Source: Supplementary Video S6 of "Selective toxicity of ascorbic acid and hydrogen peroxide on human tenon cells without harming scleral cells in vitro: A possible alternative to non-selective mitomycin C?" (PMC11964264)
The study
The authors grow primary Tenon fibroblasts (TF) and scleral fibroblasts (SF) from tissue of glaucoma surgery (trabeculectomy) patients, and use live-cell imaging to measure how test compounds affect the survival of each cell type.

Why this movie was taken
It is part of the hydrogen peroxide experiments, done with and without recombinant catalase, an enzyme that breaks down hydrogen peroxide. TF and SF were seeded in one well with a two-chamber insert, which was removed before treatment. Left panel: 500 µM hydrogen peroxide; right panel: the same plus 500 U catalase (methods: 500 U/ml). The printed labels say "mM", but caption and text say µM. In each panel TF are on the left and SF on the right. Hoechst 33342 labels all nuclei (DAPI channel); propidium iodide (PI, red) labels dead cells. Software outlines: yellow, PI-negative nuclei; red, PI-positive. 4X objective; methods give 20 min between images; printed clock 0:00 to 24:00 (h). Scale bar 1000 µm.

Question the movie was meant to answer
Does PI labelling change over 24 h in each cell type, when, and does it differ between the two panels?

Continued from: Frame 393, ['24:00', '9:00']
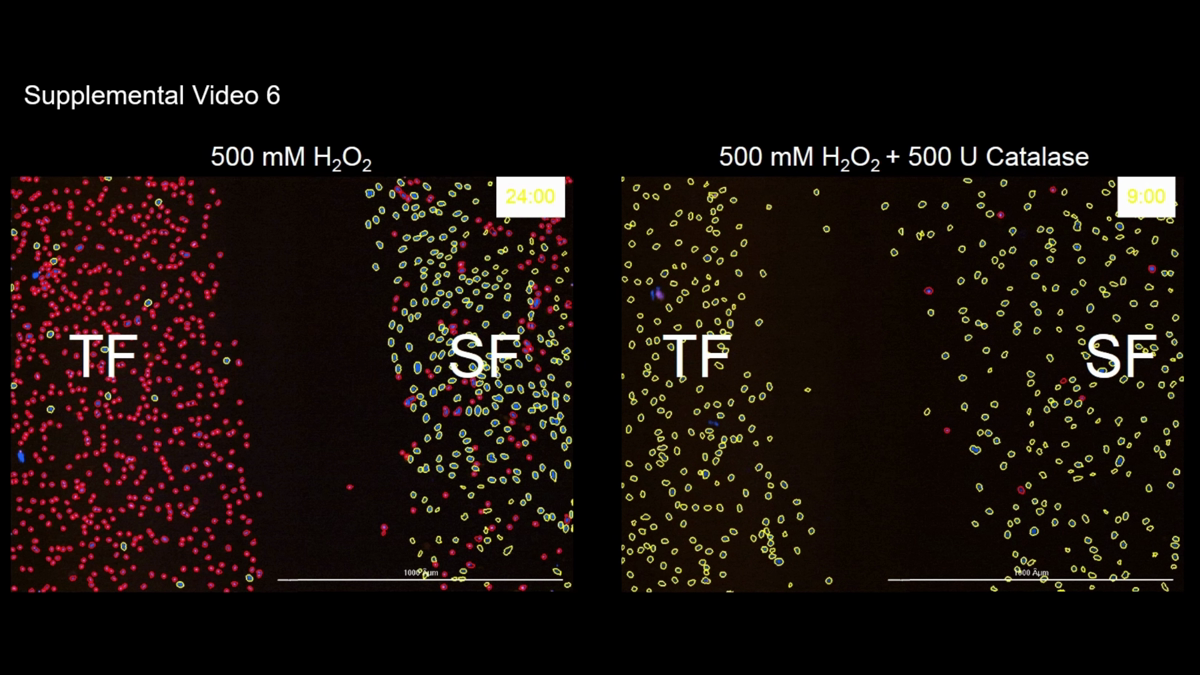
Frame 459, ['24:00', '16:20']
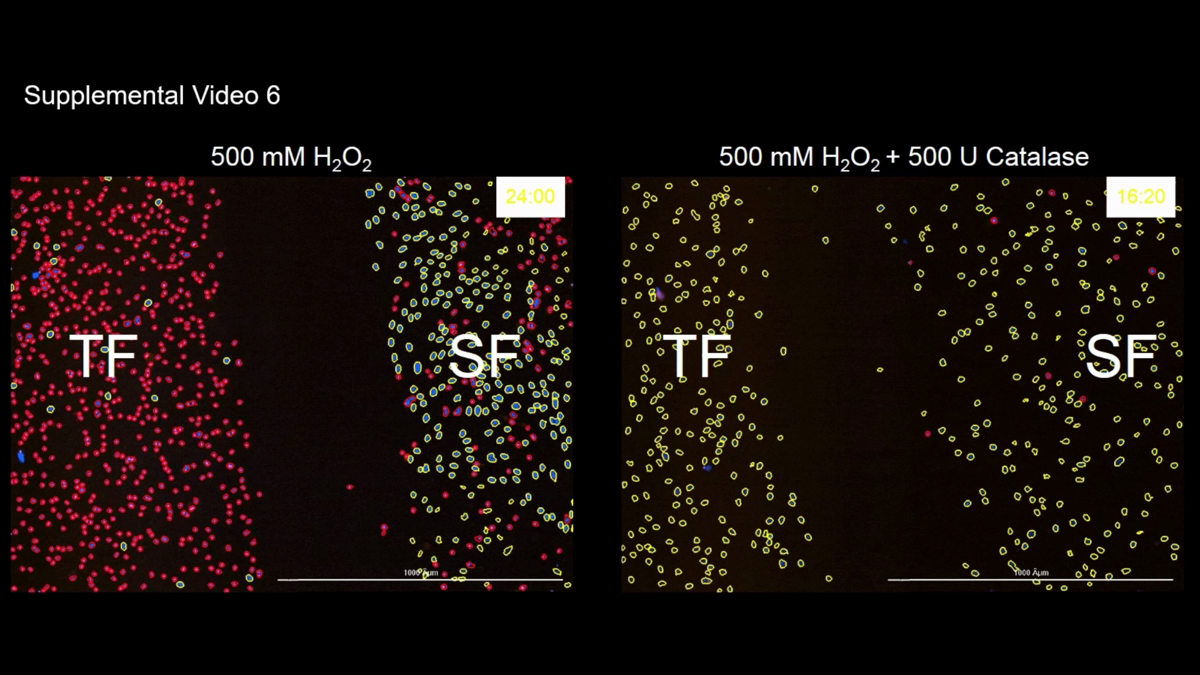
Catalase-treated Tenon fibroblasts still keep their membranes intact at 16:20: none gains a clear PI-positive outline, whereas almost all TF without catalase had died by this age. Since delayed death has not surfaced even now, catalase probably prevented the initiating damage rather than postponing failure.

Scleral fibroblasts remain stable too, with about eight scattered PI-positive nuclei at both ends of the interval. One clear interior case appears by 14:00 and persists, while other marks come and go. Two PI-positive bodies at the SF border shift outward, by roughly 70 and 110 µm, and one shrinks to a small remnant that keeps close company with PI-negative nuclei. Dead cells cannot crawl, so living neighbours are probably carrying them.

The living cells are active. The two cells already present in the gap separate, and one travels about 180 µm toward the SF. The second outline missing at 9:00, 10:00 and 10:40 belongs to this same pair, so its return is not a division. The SF front also begins to advance, and the space between the two populations narrows by about a tenth, although it stays open.

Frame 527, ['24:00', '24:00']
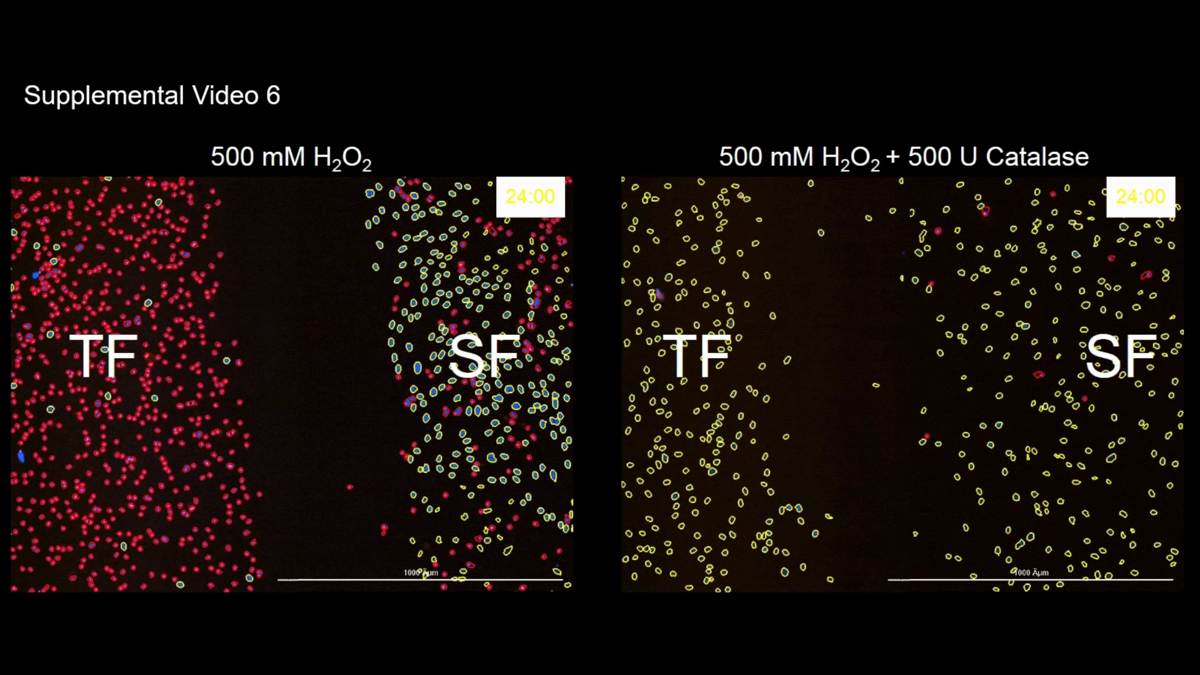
Catalase-treated Tenon fibroblasts complete 24 h with their membranes intact. None becomes clearly PI-positive, whereas almost all TF died without catalase. Fewer cells share the peroxide here, which would normally raise the dose per cell, so dilution among neighbours cannot explain their survival. Catalase probably removed the peroxide before lethal damage was set; this movie has no untreated or inactive-enzyme control.

Scleral fibroblasts show only sporadic death: one interior nucleus near the gap becomes PI-positive between 20:00 and 21:20 and stays so, with no wave. The shrunken PI-positive body that had been carried outward now travels back roughly 100 µm into the SF population, while most other corpses stay nearly put. It cannot be crawling, so living neighbours probably drag it, or one has engulfed it.

Living SF keep rearranging and a few stray into the gap. Their front has moved up to about 160 µm since the field settled at 1:40, most of it after 9:00, and the space between the populations is about a fifth narrower, though still open. Without catalase the SF front did not advance at all. Catalase thus preserves motility as well as membranes, while SF survival without it points to greater intrinsic tolerance, mechanism unmeasured.

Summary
Hydrogen peroxide enters fibroblasts and can damage DNA, lipids and proteins when it outruns their antioxidant enzymes. PI marks only the late result, failure of the plasma membrane. Without catalase, Tenon fibroblasts (TF) stayed mostly PI-negative through 3:00. PI-positive TF reached about a quarter by 4:00, half near 5:00 and roughly 90% by 7:40, then plateaued with few survivors. Both cell types had almost stopped moving before TF membranes failed. This suggests early injury followed by delayed death, by a route PI cannot identify. Scleral fibroblasts (SF) in the same medium died slowly and in patches, reaching about 30% PI-positive at 24:00; survivors hardly moved and the gap kept its width. With catalase, no TF became clearly PI-positive through 24:00, and SF showed only sporadic deaths. Both types kept moving, SF edged into the gap, and it narrowed by about a fifth. Catalase probably destroyed peroxide before lethal damage was set. Early rises in nuclear number probably reflect Hoechst loading, many of the earliest PI-positive TF calls did not last, and the catalase field shifted between 1:20 and 1:40, so exact counts from the start are unreliable.

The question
Yes: PI labelling changes strongly in peroxide-only TF, mainly between about 3:20 and 7:40, and moderately and gradually in SF, mostly after 7:40. With catalase, TF stay essentially PI-negative and SF gain only isolated positives. The 0:00, 7:40 and 22:40 peroxide-only frames show the split between cell types; the 9:00 and 24:00 catalase frames show protection. The movie answers clearly for these two wells. It answers only partly why: there is no untreated or inactivated-catalase well, starting PI labelling and cell density differ, and one well per condition cannot show reproducibility or variation among donors.

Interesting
1. Peroxide-exposed SF survive but barely move: a typical nucleus shifts 1 to 2 µm in two hours, against 6 to 8 µm with catalase, also when areas of similar density are compared. The difference is present within the first hours, in TF too, before their PI rises. In a densely seeded well of a companion movie (4 mM AA plus catalase) both types moved about 4 to 6 µm in two hours, so crowding alone is unlikely. Survivors may be sublethally injured, in ATP loss, cytoskeletal oxidation or senescence. In glioblastoma cells, extracellular peroxide slows migration and catalase restores it (PMC13257296). I am confident of the difference, but not its cause. Tracking with an untreated well, ATP measurement, washout and senescence markers would test this.

2. Nuclei in the peroxide-only well grow brighter in Hoechst, in PI-negative SF and TF alike, from about 4:00, and SF end at more than twice the level in catalase-treated SF. The background dims meanwhile, so rising display gain is an unlikely cause within that well. Impaired dye efflux, altered permeability or chromatin changes could explain it. Confidence is moderate for the rise, but low for the comparison between wells, whose display scaling may differ. Raw intensities, matched exposure and efflux inhibitors would help.

3. A crowded group of peroxide-only SF far from the gap has small nuclei, and over 40% become PI-positive. They were already smaller early on, so a vulnerable subpopulation or local crowding fits better than shrinkage just before membrane failure. Confidence is moderate for the pattern, low for cause. Tracking nuclear area with a caspase reporter, and reseeding at controlled densities, would separate these.

